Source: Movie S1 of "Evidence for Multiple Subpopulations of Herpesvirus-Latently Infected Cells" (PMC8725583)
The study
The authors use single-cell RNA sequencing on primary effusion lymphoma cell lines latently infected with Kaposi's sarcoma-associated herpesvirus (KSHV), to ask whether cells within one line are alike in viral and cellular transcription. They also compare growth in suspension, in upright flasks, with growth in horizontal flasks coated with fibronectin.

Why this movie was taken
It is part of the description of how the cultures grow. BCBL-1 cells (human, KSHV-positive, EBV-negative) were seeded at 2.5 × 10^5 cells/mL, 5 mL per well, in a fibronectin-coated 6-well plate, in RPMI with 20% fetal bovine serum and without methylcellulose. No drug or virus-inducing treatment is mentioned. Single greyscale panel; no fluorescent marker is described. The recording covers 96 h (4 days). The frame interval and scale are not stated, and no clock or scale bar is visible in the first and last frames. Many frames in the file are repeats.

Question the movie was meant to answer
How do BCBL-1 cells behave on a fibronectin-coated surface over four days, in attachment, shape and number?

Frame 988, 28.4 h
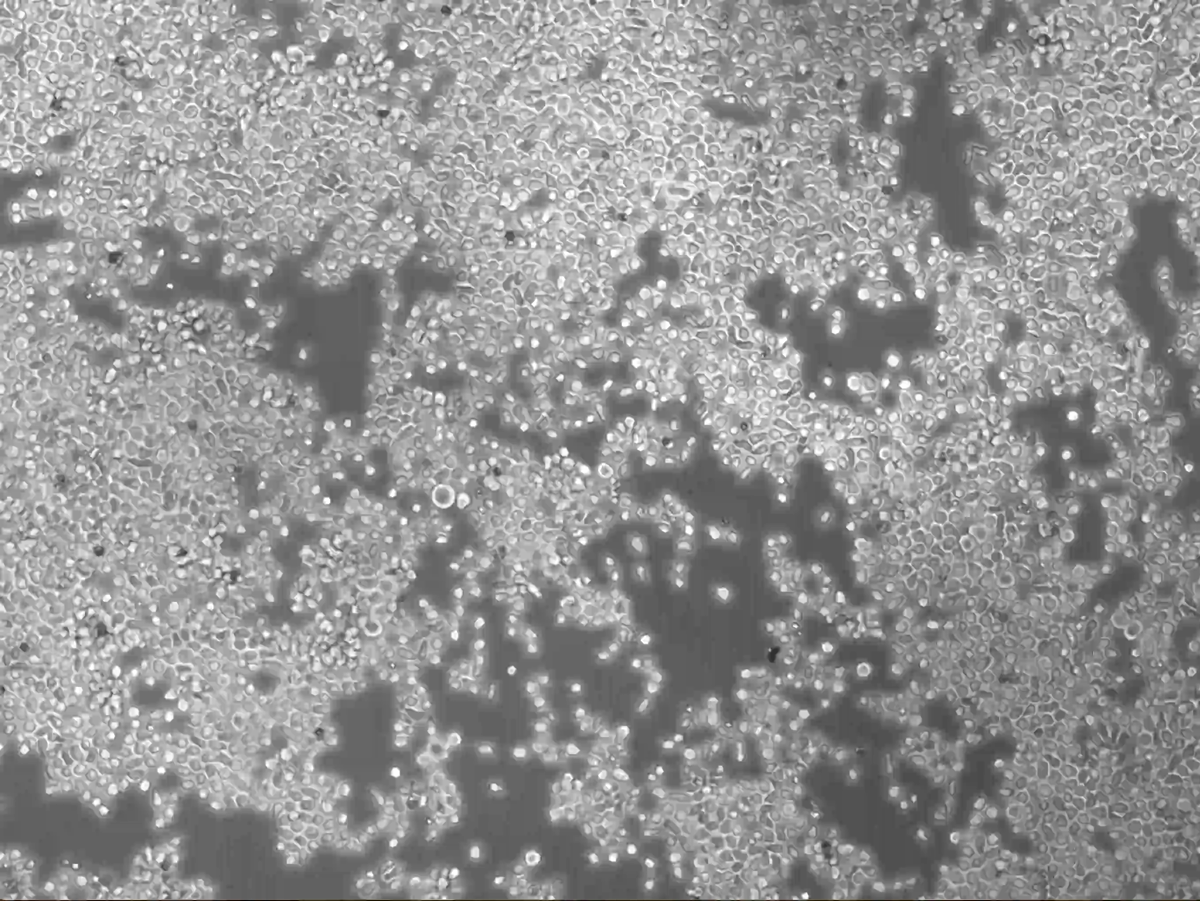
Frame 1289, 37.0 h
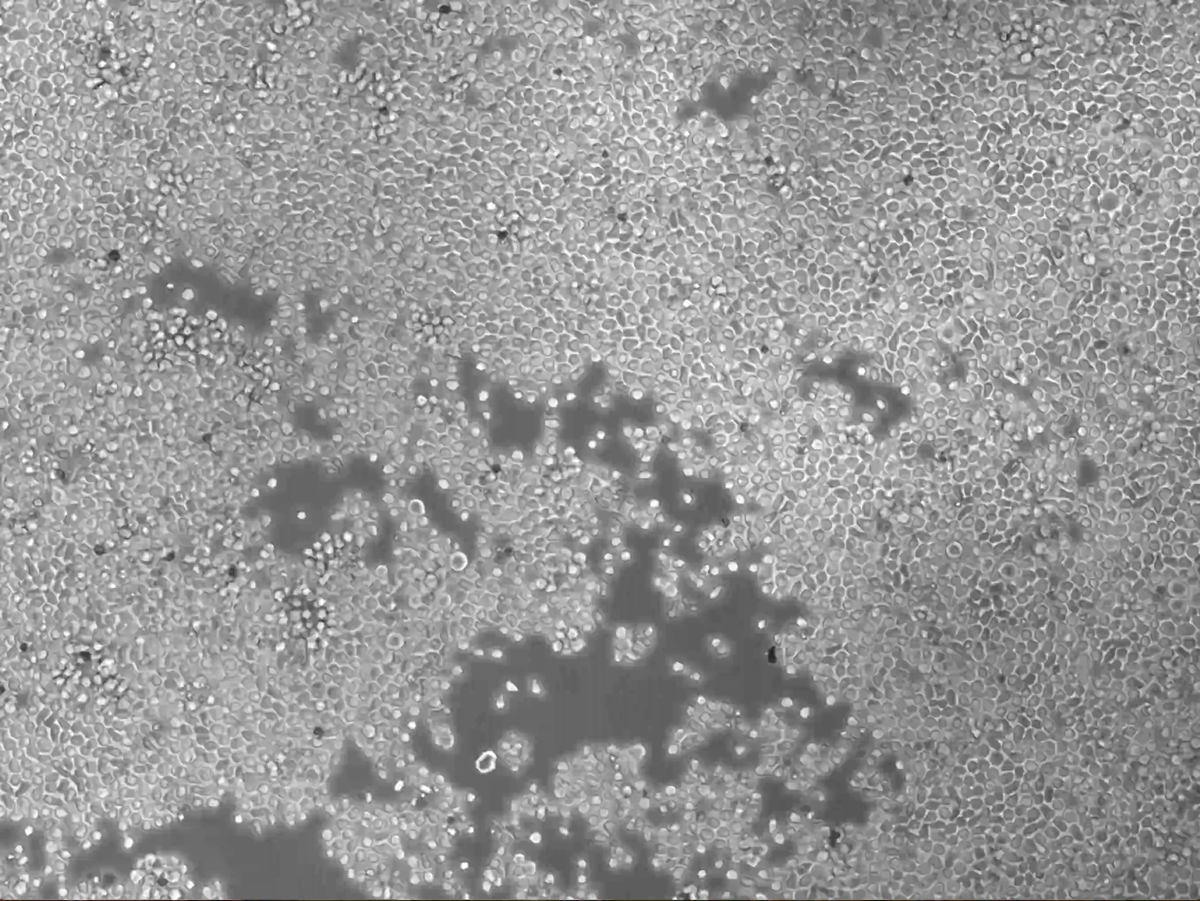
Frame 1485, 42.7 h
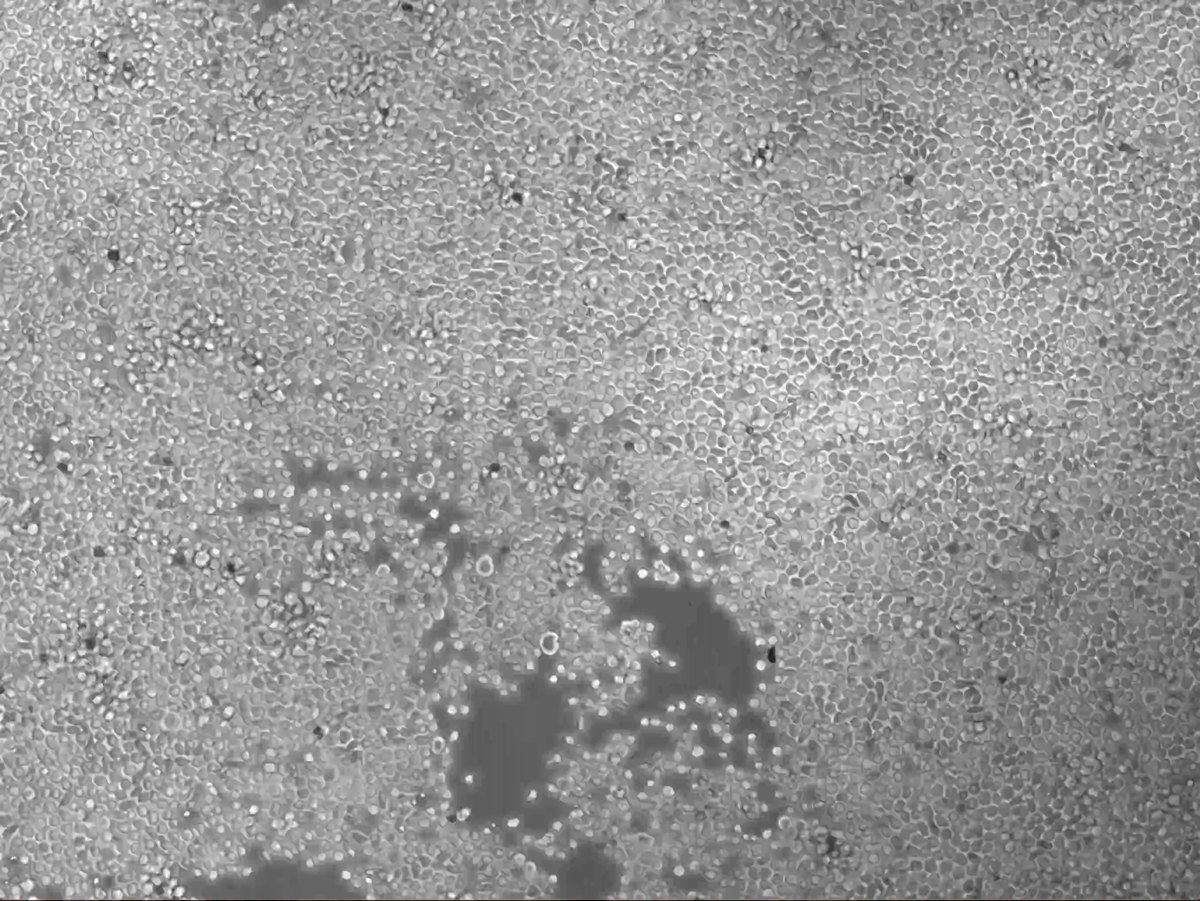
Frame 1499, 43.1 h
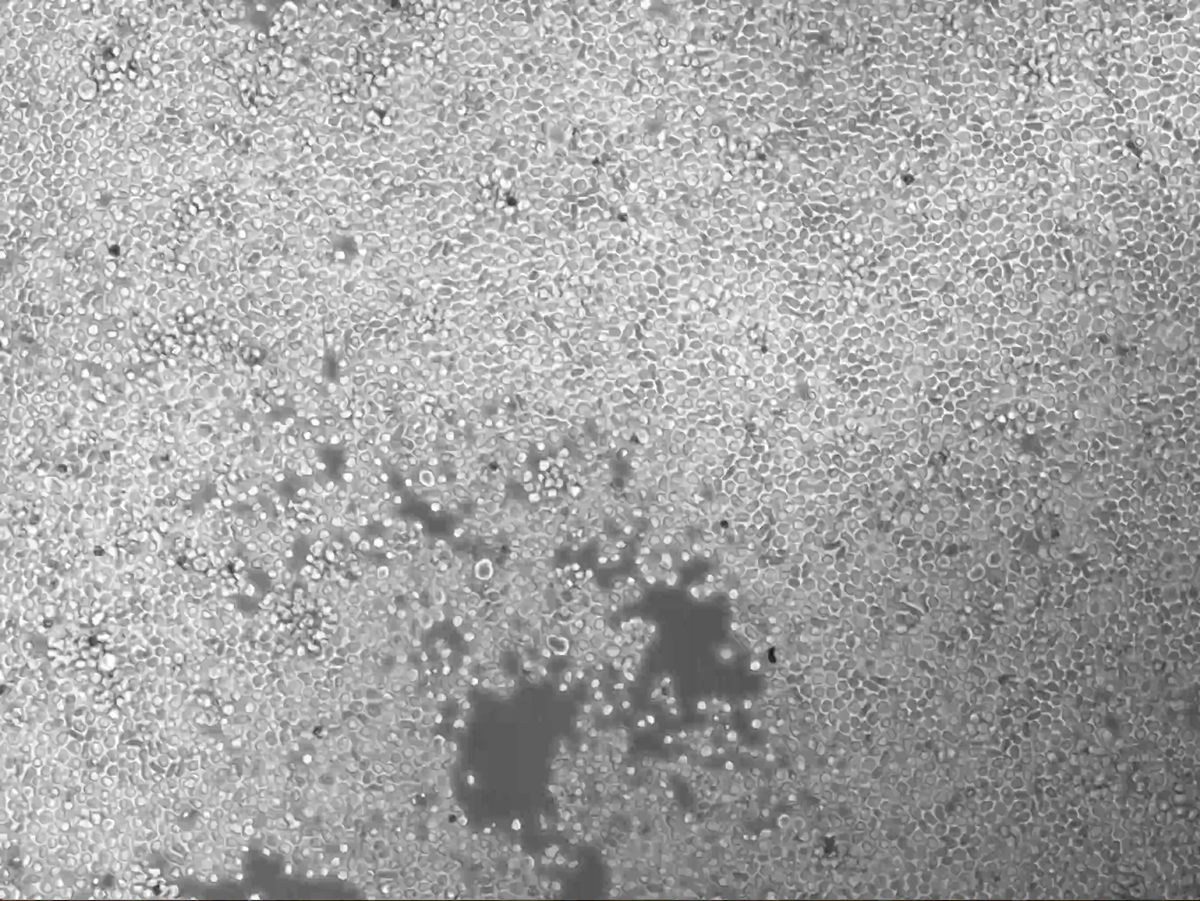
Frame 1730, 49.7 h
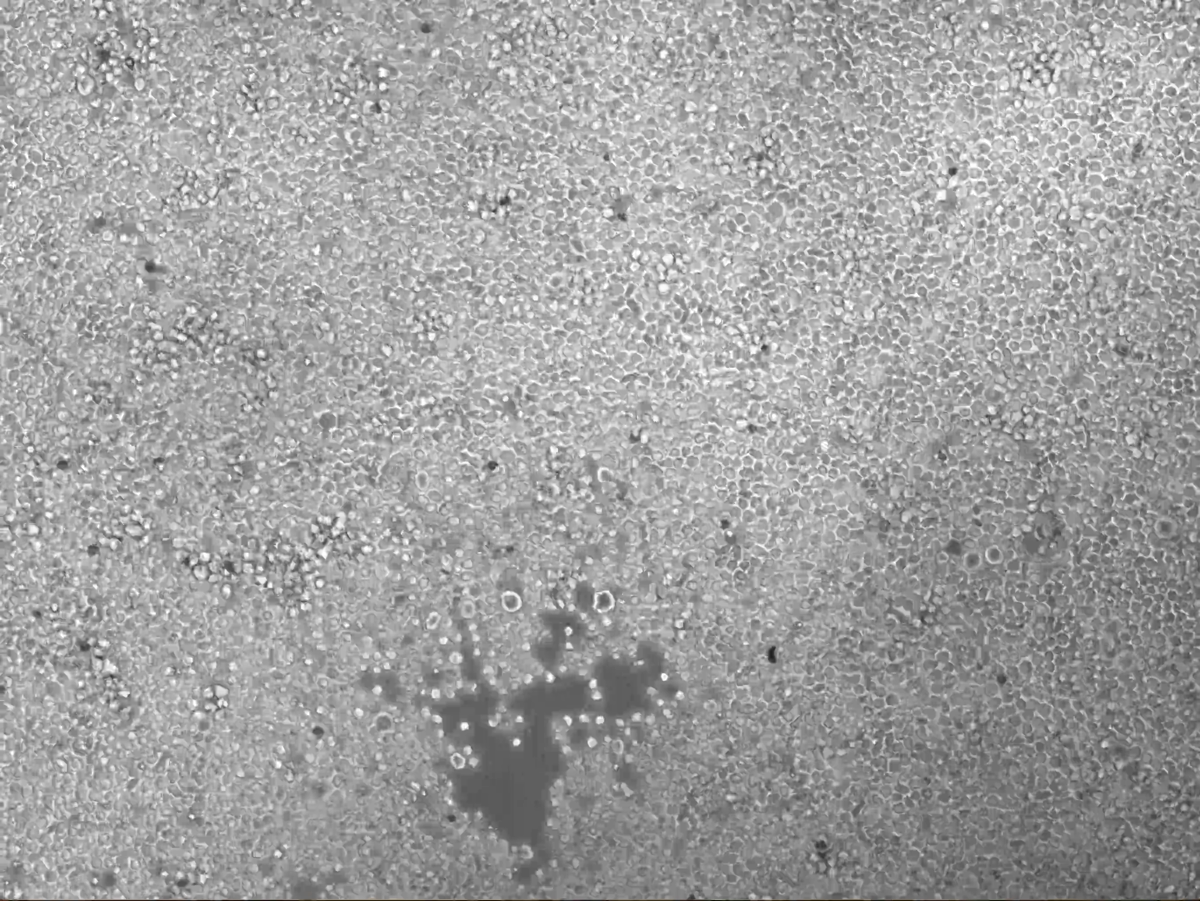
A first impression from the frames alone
The late pile traces back to a focus of rounded cells present since before the sheet closed. Seen: rounded, refractile cells sit together beside the upper left gap at 27 to 28 h. They are clear at 35.7 to 38.4 h, remain after the gap closes by 41 h, and recur within a few cell diameters at most sampled times to 82 h, before compacting at about 88 h. The notes treat piling mainly as a result of crowding from about 74 h, but this focus precedes confluence by more than 30 h. Inference: the site, or the cells there, may differ, for example through poor fibronectin coating, a debris nucleus, a more cohesive or less adhesive subclone, or dying cells. A persistent adhesion-poor subpopulation would bear on the study's question of whether cells in one line are alike. Cell identity cannot be followed, so fixed place and fixed cells are not separated.

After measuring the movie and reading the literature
A late cell pile marks an early patch
In one filmed dish of virus-carrying lymphoma cells, the largest pile on day four sits within about three cell widths of a patch of rounded cells present since about 20 hours, and six other patches in the same view also stayed in place from 28 hours; why they stay is unknown.

What cannot be tested comes first: cells cannot be followed, there is one field and no other movie, and height, viability and coating are unknown. The cause is therefore open.

BCBL-1 lymphoma cells on fibronectin spread into islands that close into a sheet by about 60 h. On day four a compact pile of rounded cells stands at the upper left. The first reader traced it to a rounded-cell focus older than the closed sheet. For this pile the pixels agree. Rounded cells with dark gaps sit there in nearly all frames viewed from 19 h, on an island edge beside a gap, through gap closure at about 40 h, to 88 h. With gaps, specks and shading dealt with, local contrast ranks the site at 0.95-1.00 of the field in 16 of 16 time bins, 20-96 h. Drift is small until 82 h.

The focus is neither fixed in shape nor steadily growing. It shrinks at 56-60 h and regrows, and the pile forms as two lobes draw together at 86-88 h, shifting its centre about three cell widths.

Nor is it alone: 7 sites persist from 28 h. Of the 12 strongest late peaks, 9 were already high at 28-36 h (p=0.005). But at 20-24 and 24-28 h only 6 and 3 were, no better than chance, and predicting forward from 28-36 h is not significant for 12 foci (7 of 12, p=0.14), becoming so from 36-44 h (9 of 12, p=0.014). The earliest part of the history thus holds for the named pile, not for the field.

Six of the seven sites lie within 36 px of a dark speck, far closer than random points, although dark gaps may be mistaken for specks. Debris may well hold those six. The named focus has no speck within 98 px, so it is the only one that argues for something else. An edge is not enough: 2 of 5 gap-touching foci lasted, against 12 of 15 elsewhere. Texture changes slowly in the foci, but contrast matching was incomplete, and correlation at 3.6 h is weak.

I favour, at about 45%, a cohesive cluster that holds together; a coating flaw remains possible. A subclone is unsupported, and the authors say adherence is not a subclone trait. The paper uses the movie only for adhesion; Figs 1, 3 and 4 show no foci. B-cell clumping, shedding of rounded cells and multilayer growth are known. What remains new is tracing one lymphoma pile back about three days.

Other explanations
1. Debris nucleus: 15% for F1 (nearest strict speck 98 px), but the leading candidate for the other six sites, all within 36 px of a speck; for all seven the median is 16 px against 63 px at random, p=0.0003. Partly circular, as dark gaps in a focus can be detected as specks, yet rosettes around solid specks are visible.
2. Weak patch of fibronectin or plastic: 20% for F1. Fits fixed place; untestable. Against: an attached island covers the site from the start and the pile shifted about 3 cells.
3. Crowding alone: 10%. 9 of 12 late peaks were already high at 28-36 h, so crowding does not set all sites; it may drive growth.
4. Rim or suture relic: could explain F1's origin. As a general cause of persistence it fails: of the 20 strongest foci at 36-44 h, 2 of 5 touching a gap and 12 of 15 away from one were high at 88-96 h. Correction to my first version: not all rim foci vanished. 5%.
5. Distinct poorly adhesive subclone, or dying/lytic cells: no evidence either way. 5%.
6. Shading, drift or compression: rejected for F1; cells are individually visible and specks stay put.

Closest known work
Nearest opened: PMC8124513 (passages): time-lapse of adherent carcinoma lines shedding rounded floating cells around division, which may reattach. Same: attached and unattached states coexist. Differs: no fixed foci, not lymphoma.
PMC5705804 (passages): EBV-transformed B cells clump, with LFA-1/ICAM-1 important. Same: B-cell clumping. Differs: EBV-driven suspension clumps; BCBL-1 is EBV-negative.
PMC12640341 (passages): model of monolayer-to-multilayer growth. Same: growth over a base layer. Differs: model only.
PMC8725583 (source, opened): same movie, adherence only.
PMC2912296 (search abstract only): integrin-fibronectin cohesion of aggregates.
Left as new: a piling site in a lymphoma sheet traced back about three days. Ten searches found no such report.

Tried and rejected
First script gave no output. An un-normalised bright-times-dark map gave unstable F1 ranks, 0.36-0.99, following shading and gap edges; replaced by regional normalisation and speck masking. Without speck masking, late peaks were not above chance before 28 h either (p=0.17-0.63 at 15-28 h) and one late peak, (750,654), lay beside a fixed speck. A clump at 14-16 h touched the island and left, so it is not the founder. My earlier claim that rims round the last gap vanish was too strong: 2 of 5 gap-touching foci ranked high later. Lineage tracking was not attempted. Rank measures texture, not cells; F1 was chosen beforehand by the first reader, the other sites by the map.

